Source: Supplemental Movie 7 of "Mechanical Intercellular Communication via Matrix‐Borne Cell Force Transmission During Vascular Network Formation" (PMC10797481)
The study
The authors place human umbilical vein endothelial cells on suspended mats of electrospun, RGD-coated dextran methacrylate fibres of tunable stiffness, and test whether and how cells communicate mechanically through the fibres while assembling into multicellular structures.

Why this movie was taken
It tests three drugs on calcium signalling in cells patterned into lines (design: two parallel lines per 1 mm square mat) on low stiffness mats that cells can deform. Title cards name the conditions: PF228 (PF573228, 10 µM, inhibits focal adhesion kinase), GSK205 (10 µM, inhibits the TRPV4 channel) and GsMTx4 (5 µM, inhibits the Piezo1 channel). The PF228 card comes first and a GsMTx4 card is at or near the end of the usable frames; the legend also lists GSK205. Green is calcium signal from the dye Cal520 (brighter when calcium rises). Confocal timelapse of 10 min per condition; the related calcium experiment was imaged about 2 h after patterning. Frame interval not stated. Scale bar 100 µm. The legend lists no untreated control.

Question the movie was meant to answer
What does calcium signal do over time in individual cells and along the lines under each inhibitor?

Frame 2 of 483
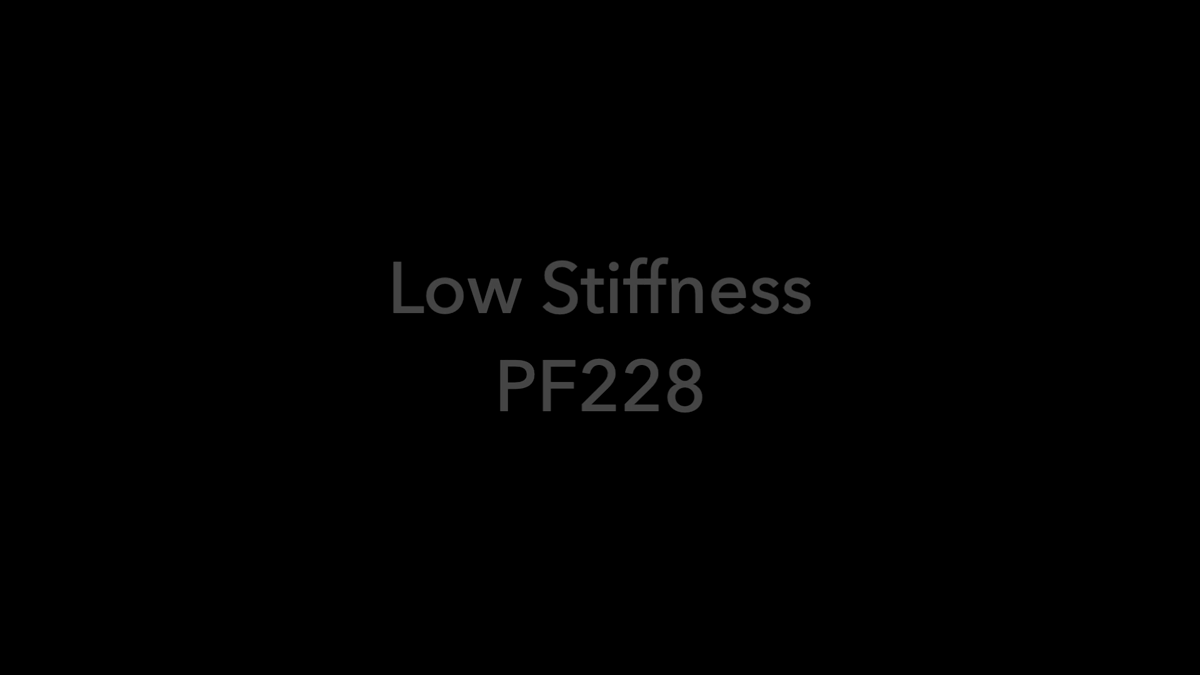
Human umbilical vein endothelial cells, patterned in lines, are about to be followed on a suspended mat of soft dextran methacrylate fibres. Their integrins grip the RGD coating, and actomyosin contraction pulls on the fibres through focal adhesions. Because soft fibres yield, one cell's pull can displace fibres under a neighbour and so carry a mechanical signal between cells that may not touch. In endothelial cells generally, membrane stretch or adhesion tension can open channels such as Piezo1 and TRPV4, and calcium entry can be amplified by release from the endoplasmic reticulum before pumps restore the resting level. Cal520 reports these rises as brightening.

The first test removes focal adhesion kinase activity with PF228. FAK signals from engaged integrins and governs adhesion turnover, so its loss could weaken both force transmission and the response to force, though store release or other channels might still produce calcium transients. GSK205 and GsMTx4 instead target the channels themselves. With no untreated control listed, the movie can compare drugs but cannot by itself show how far any of them lowers activity.

This frame holds only the card naming low stiffness and PF228; no cells are visible, so their calcium state is still unknown.

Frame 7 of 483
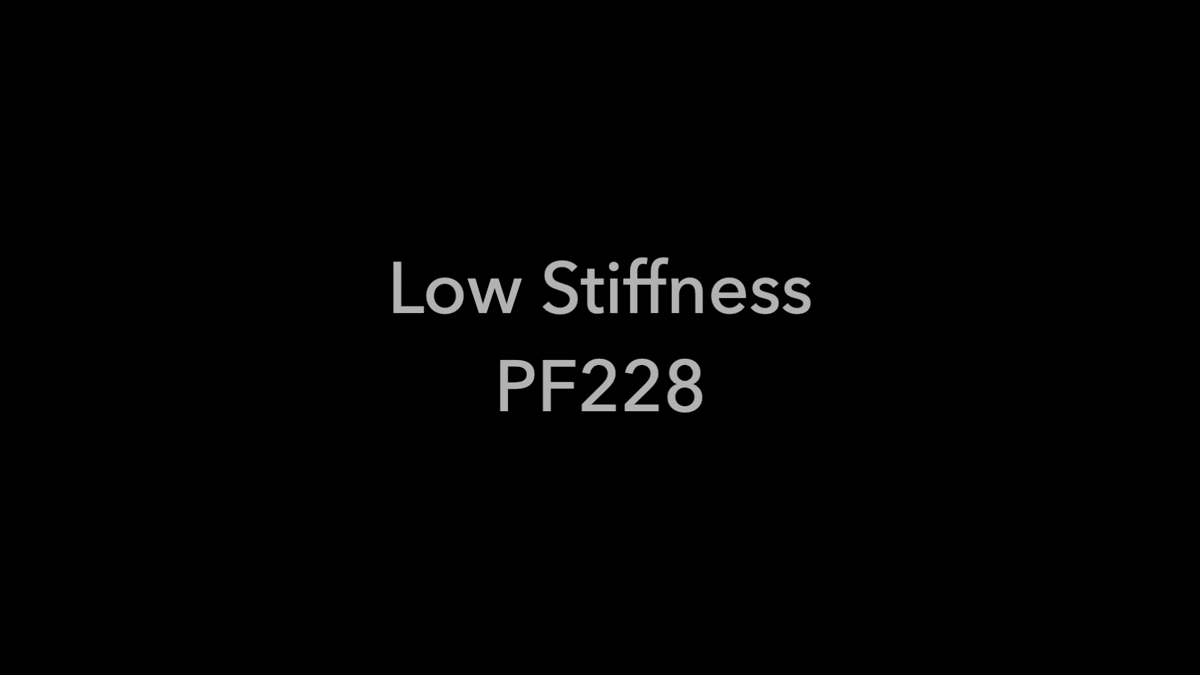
The endothelial cells have not yet come into view, so their calcium under FAK inhibition remains unknown. Only the title card for PF228 on low stiffness fibres is shown, and its brightening is a fade-in of text, not a rise in Cal520 signal and not elapsed time in the experiment.

When the cells appear, the pattern of any activity will be informative. If PF228 mainly weakens the adhesion signalling that links fibre tension to calcium entry, cells should probably hold a steady Cal520 level, with few transients. Brief flashes in scattered single cells would suggest that store release or channels independent of FAK still work. Flashes passing in order from neighbour to neighbour along a line would suggest that cells still signal to each other, though gap junctions or released ATP could do this as well as fibre tension.

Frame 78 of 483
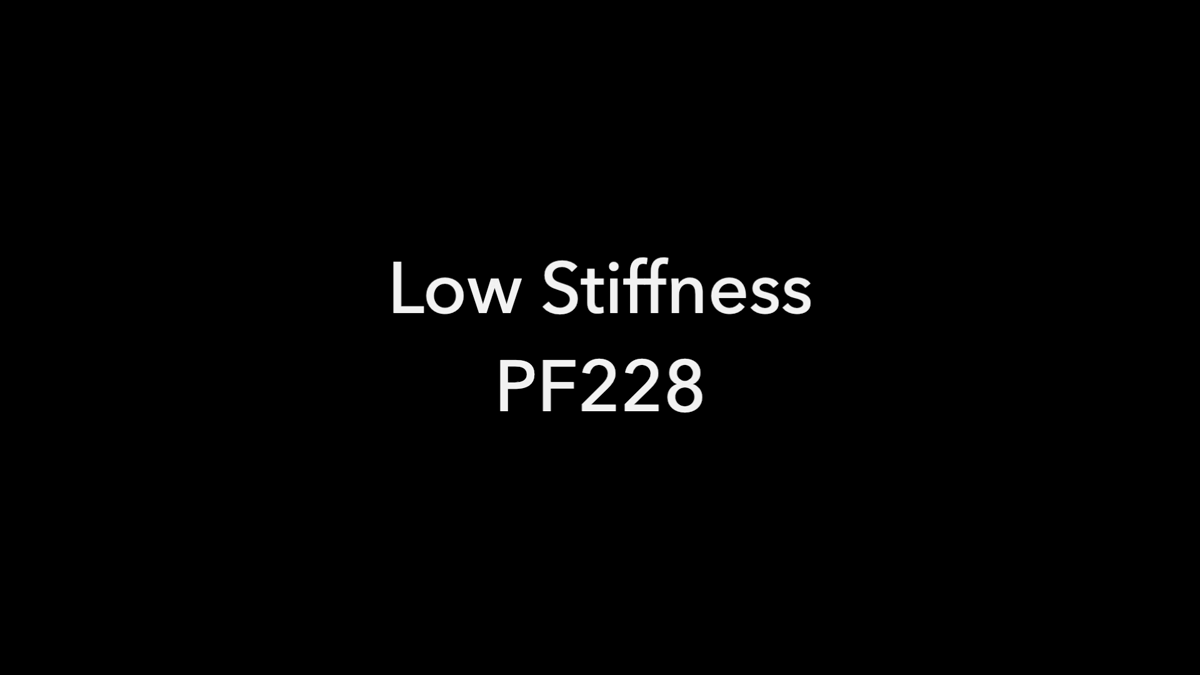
The endothelial cells are still out of view, so nothing can yet be said about their calcium under FAK inhibition. The PF228 card fills this whole interval, and its slight dimming by the end is probably the start of a fade-out, with no experimental time passing for the cells.

Once the cells appear, their changes over time will say more than how bright each one is at the start. Cal520 is a single-wavelength dye, so a steadily bright cell may simply have taken up more dye or be rounder and thicker, as cells only about two hours after patterning might well be. A rise and fall within one cell that keeps its shape and position would be better evidence of calcium entering the cytosol and being pumped back out.

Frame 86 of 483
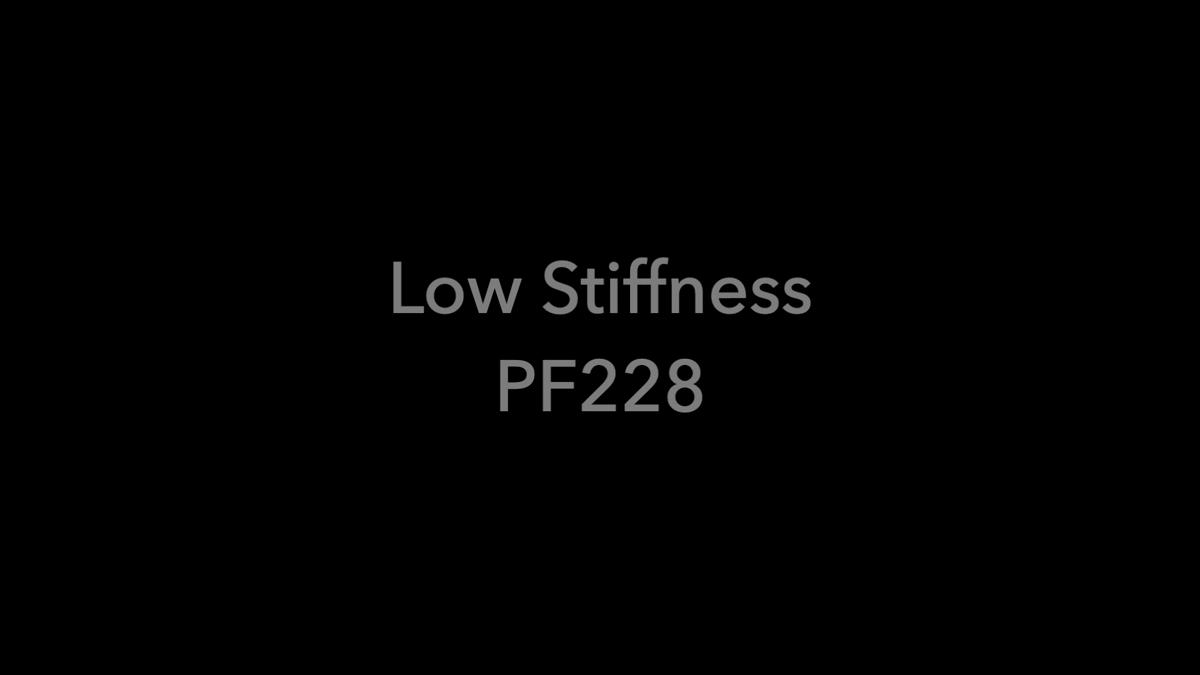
The endothelial cells remain out of view, so their calcium under FAK inhibition is still unknown. The PF228 card is now clearly fading out, which confirms the earlier guess; the dimming belongs to the text and reports no fall in Cal520 signal.

When the cells do appear, the first frames may carry a similar fade-in. A brightening shared by every cell at once, at the same rate, should therefore be read as the edit and not as a synchronous calcium rise. Calcium activity should instead show as differences between cells, with one cell brightening and recovering while its neighbours along the line stay steady or follow after a delay.

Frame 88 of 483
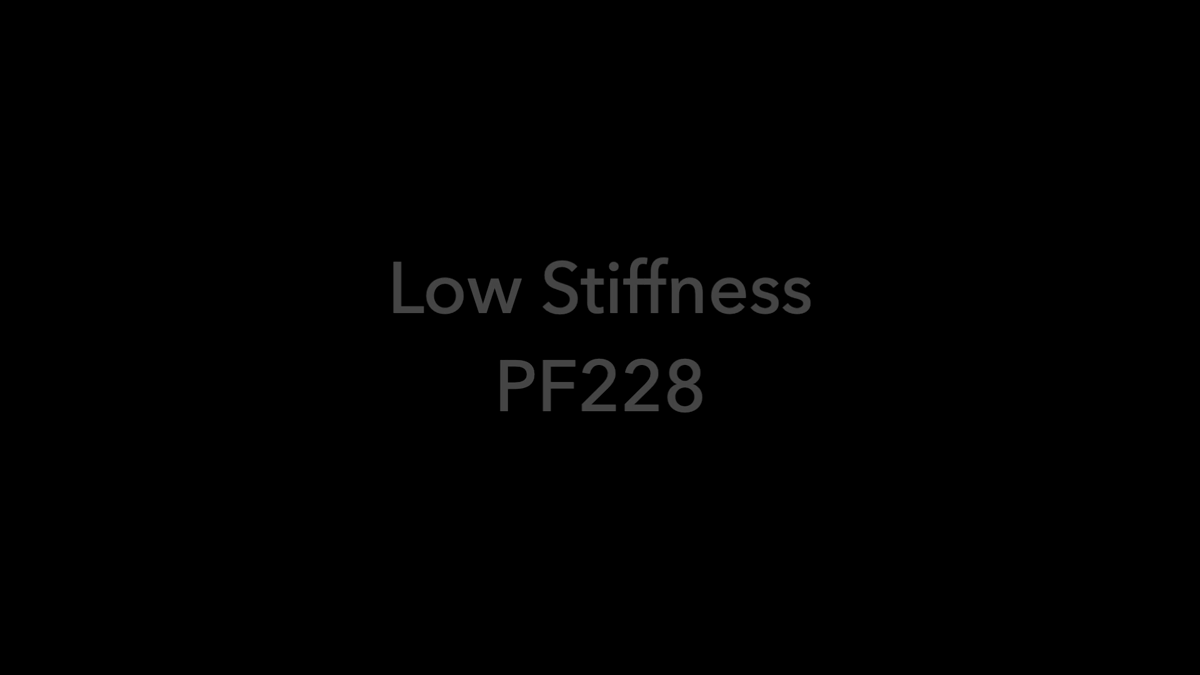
The endothelial cells are still out of view, and nothing about their calcium under FAK inhibition can be read from this interval. The PF228 card simply continues to fade, with no Cal520 signal yet showing behind it, so this darkness says nothing about whether the cells are quiet.

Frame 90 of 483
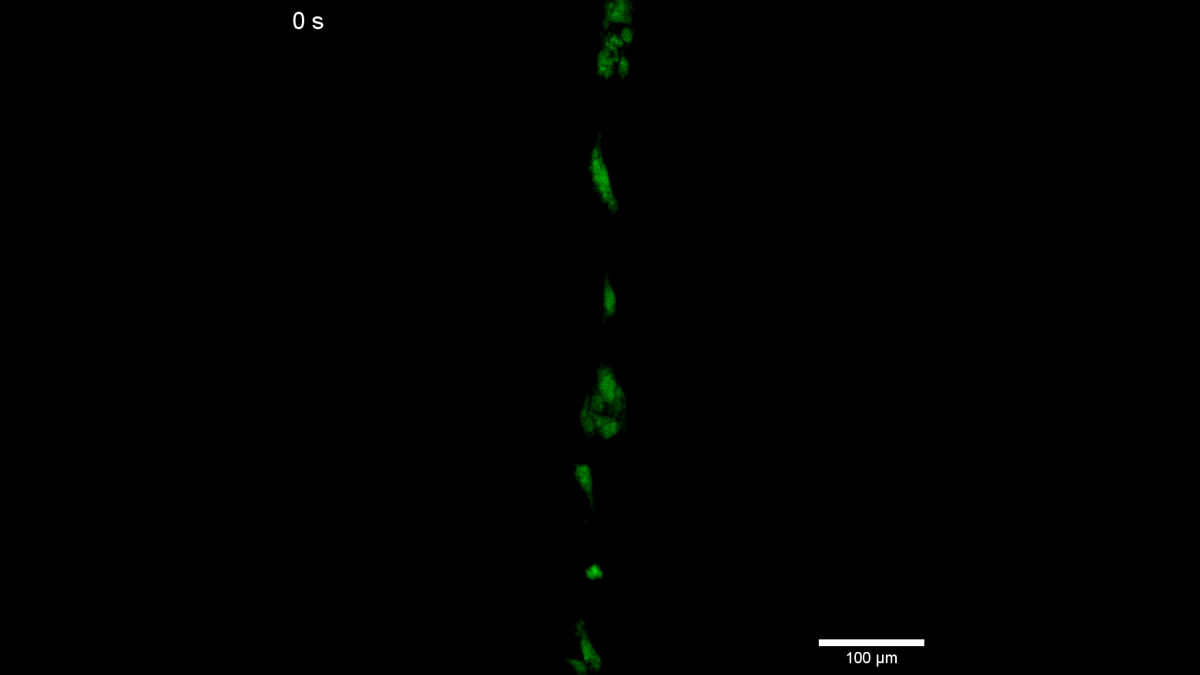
The endothelial cells are now in view at the clock's 0 s, and under FAK inhibition they sit along one line as single cells and small clusters. Several single cells are spindle-shaped and roughly aligned with the line, so they have attached and polarised, probably along fibres or toward neighbours. PF228 therefore has not abolished spreading, though when it was added is not stated.

Gaps of roughly 25 to 55 µm separate most groups. Across these gaps, fibre tension or released ATP could carry a signal, whereas gap junctions would need contact through processes too thin to see here. Within the clusters, cells may touch directly.

All cells show moderate Cal520 signal, with no cell far brighter than the rest. The compact, rounded cell is slightly brighter, which may only reflect its thickness. This is a starting level, so no transient can be called yet. The scale bar is already at full brightness, so the shared fade-in I warned of probably does not apply.

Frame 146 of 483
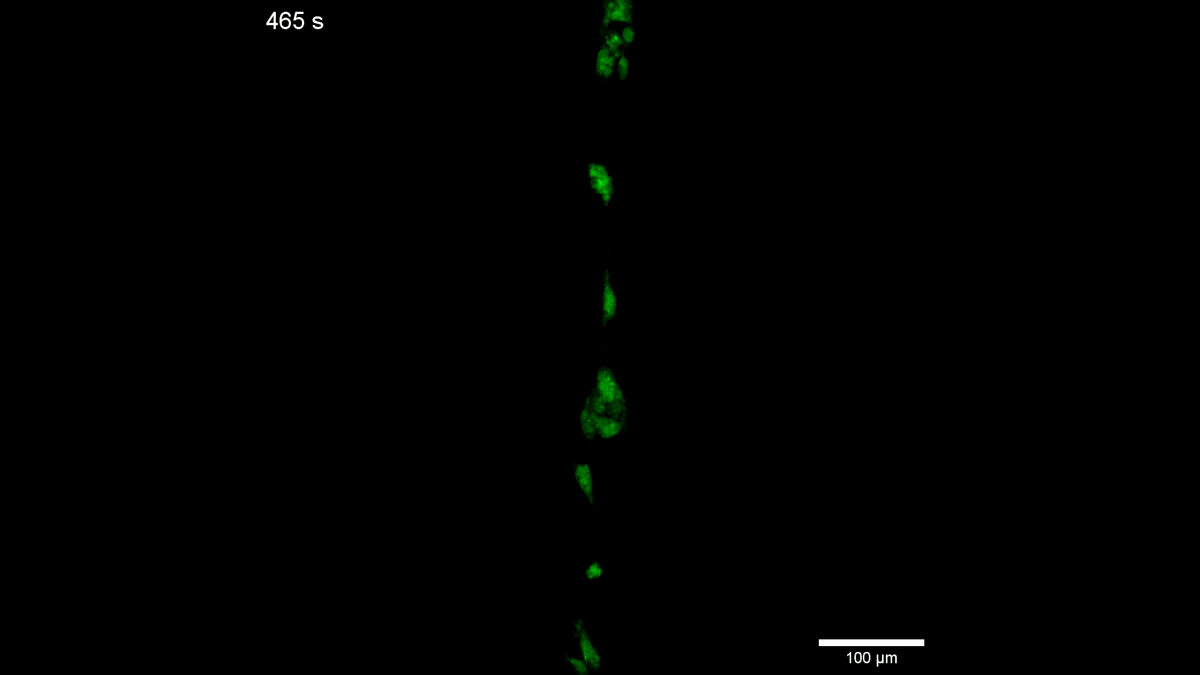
Under FAK inhibition, no endothelial cell fires and clears a calcium transient over 465 s, and no rise passes along the line, even frame by frame at about 8 s. Most cells drift by a tenth or so. This would fit weakened adhesion signalling, but without an untreated control in this movie it could be normal for these cells.

Two cells behave differently. The longest spindle cell turns lumpy by 40 s and shortens from about 75 to 40 µm. The end facing away from its spindle-shaped neighbour withdraws about 28 µm, the facing end only about 8 µm. Its lumpy outline suggests blebbing, where cortical contraction pushes membrane outward as adhesions let go. FAK loss may contribute, but cell death, light damage or rounding for division could look similar. Its patches brighten as it compacts while its total Cal520 signal falls slightly, so the same dye gathered into a thicker body explains the brightening without a calcium rise.

The spindle-shaped neighbour, about 55 µm away, keeps its shape but brightens by about a third between 365 and 430 s, then eases to about a quarter above its earlier level and holds there. That is a modest, lasting rise, not a transient. It could be a calcium step, and it comes late in the retraction, but timing alone does not show that fibre tension caused it.

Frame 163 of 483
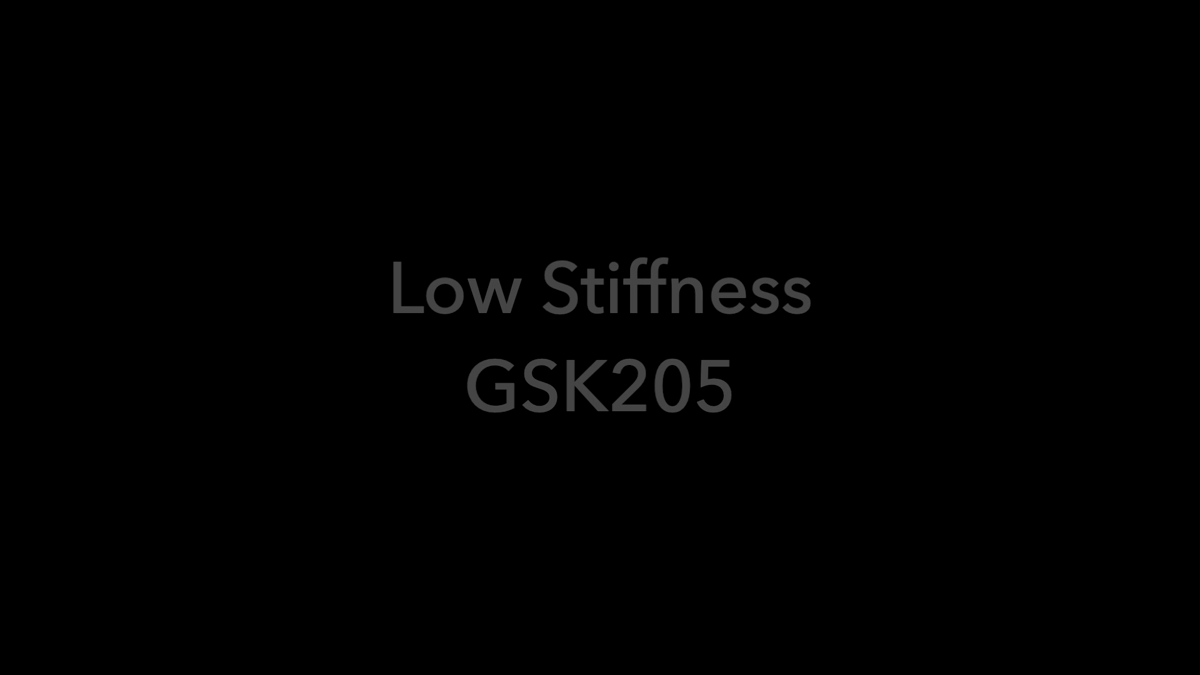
Under FAK inhibition, the endothelial cells stay free of transients to the end of the run. From 465 to 590 s no cell shows a clear rise and recovery in Cal520, and no signal passes along the line. Frames are about 8 s apart, so whole-cell transients of the usual tens of seconds would have shown.

The retracting cell keeps compacting at about the same or slightly faster pace, from roughly 40 to 31 µm, and its outline stays lumpy. Its total signal falls only about 5 per cent, so it holds its dye and its membrane has probably not ruptured; this argues against lytic death but not against apoptosis or detachment. Its spindle-shaped neighbour stays at the raised level it reached earlier and gains a little more, with no return to baseline and no change of shape. A sustained calcium rise or a small change in thickness or focus could each do this, though the cells on either side do not step up with it.

The card now names GSK205, so the next test blocks TRPV4 while FAK and Piezo1 are not the intended targets. If those cells flash, calcium can rise without TRPV4; if they too stay quiet, the missing untreated control will make that hard to interpret.

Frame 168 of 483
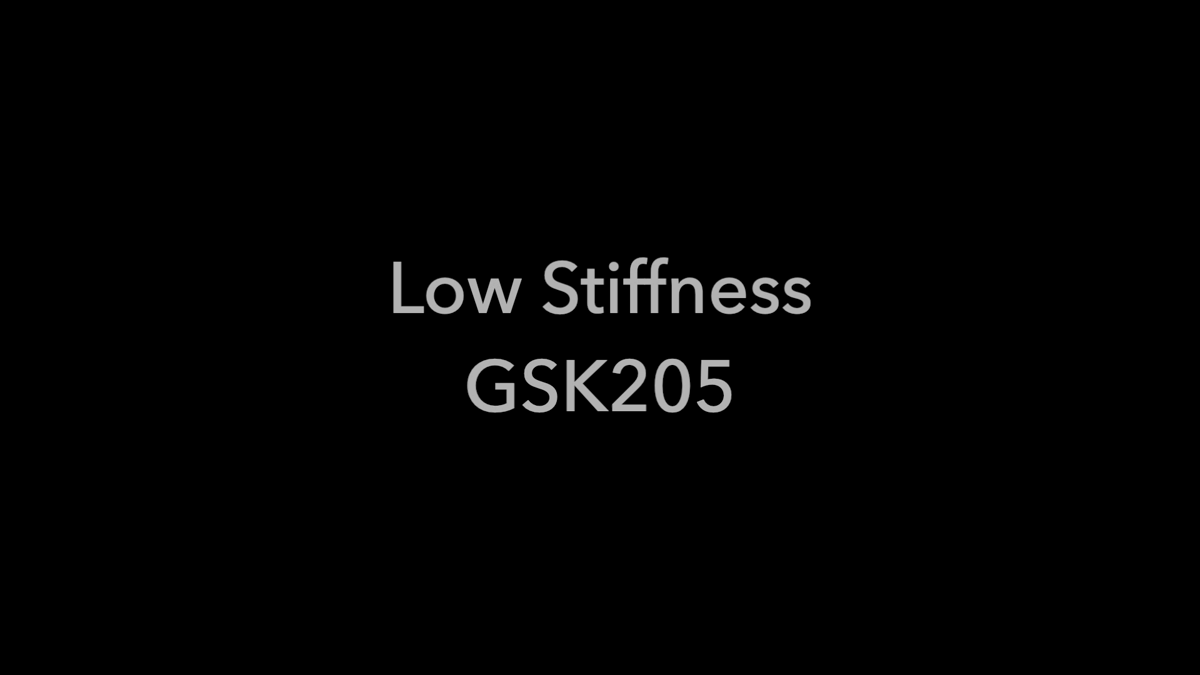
The endothelial cells treated with GSK205 are not yet in view, so their calcium with TRPV4 blocked is still unknown. Only the title card brightens, which is a text fade-in with no experimental time passing.

In other endothelial work, force on integrins can open TRPV4 near adhesions within milliseconds, and the channel also responds to swelling and to lipid messengers. Blocking it should remove one entry route while leaving FAK, and so adhesion turnover, less directly affected. Cell shape will therefore be worth following alongside Cal520. If no cell rounds up and retracts as one did under PF228, that would be consistent with FAK loss having contributed, though a single retracting cell is weak evidence. If cells here retract too, a shared cause such as light damage or recent seeding becomes more likely.

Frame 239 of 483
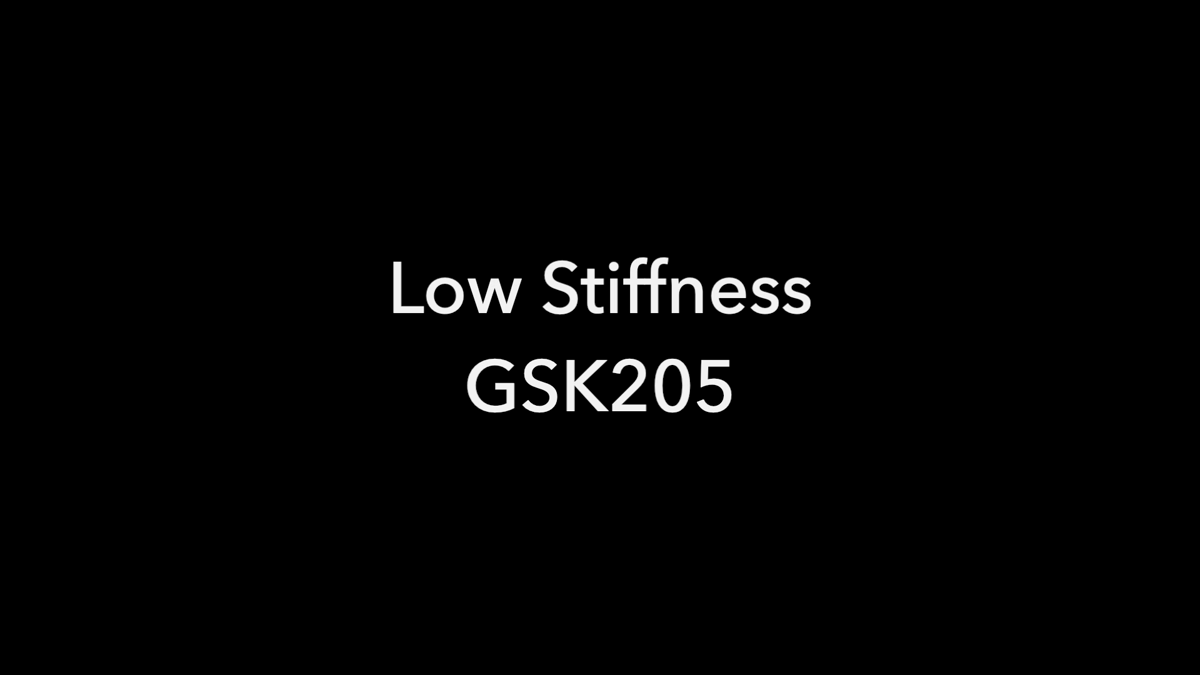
The GSK205-treated endothelial cells are still out of view, so their calcium with TRPV4 blocked remains unknown. The title card reaches full brightness and has just begun to dim, probably the start of its fade-out, and no experimental time passes for the cells.

Blocking TRPV4 should leave Piezo1 and store release in place, so a cell pulled by its neighbour could still raise calcium. Brief single-cell rises here would suggest that those routes work without TRPV4. Steady Cal520 would match most of the cells under PF228, where one spindle cell stepped up by about a third but none fired a transient. It would fit TRPV4 and FAK acting in one adhesion-linked pathway, but equally well cells that are normally quiet at this stage.

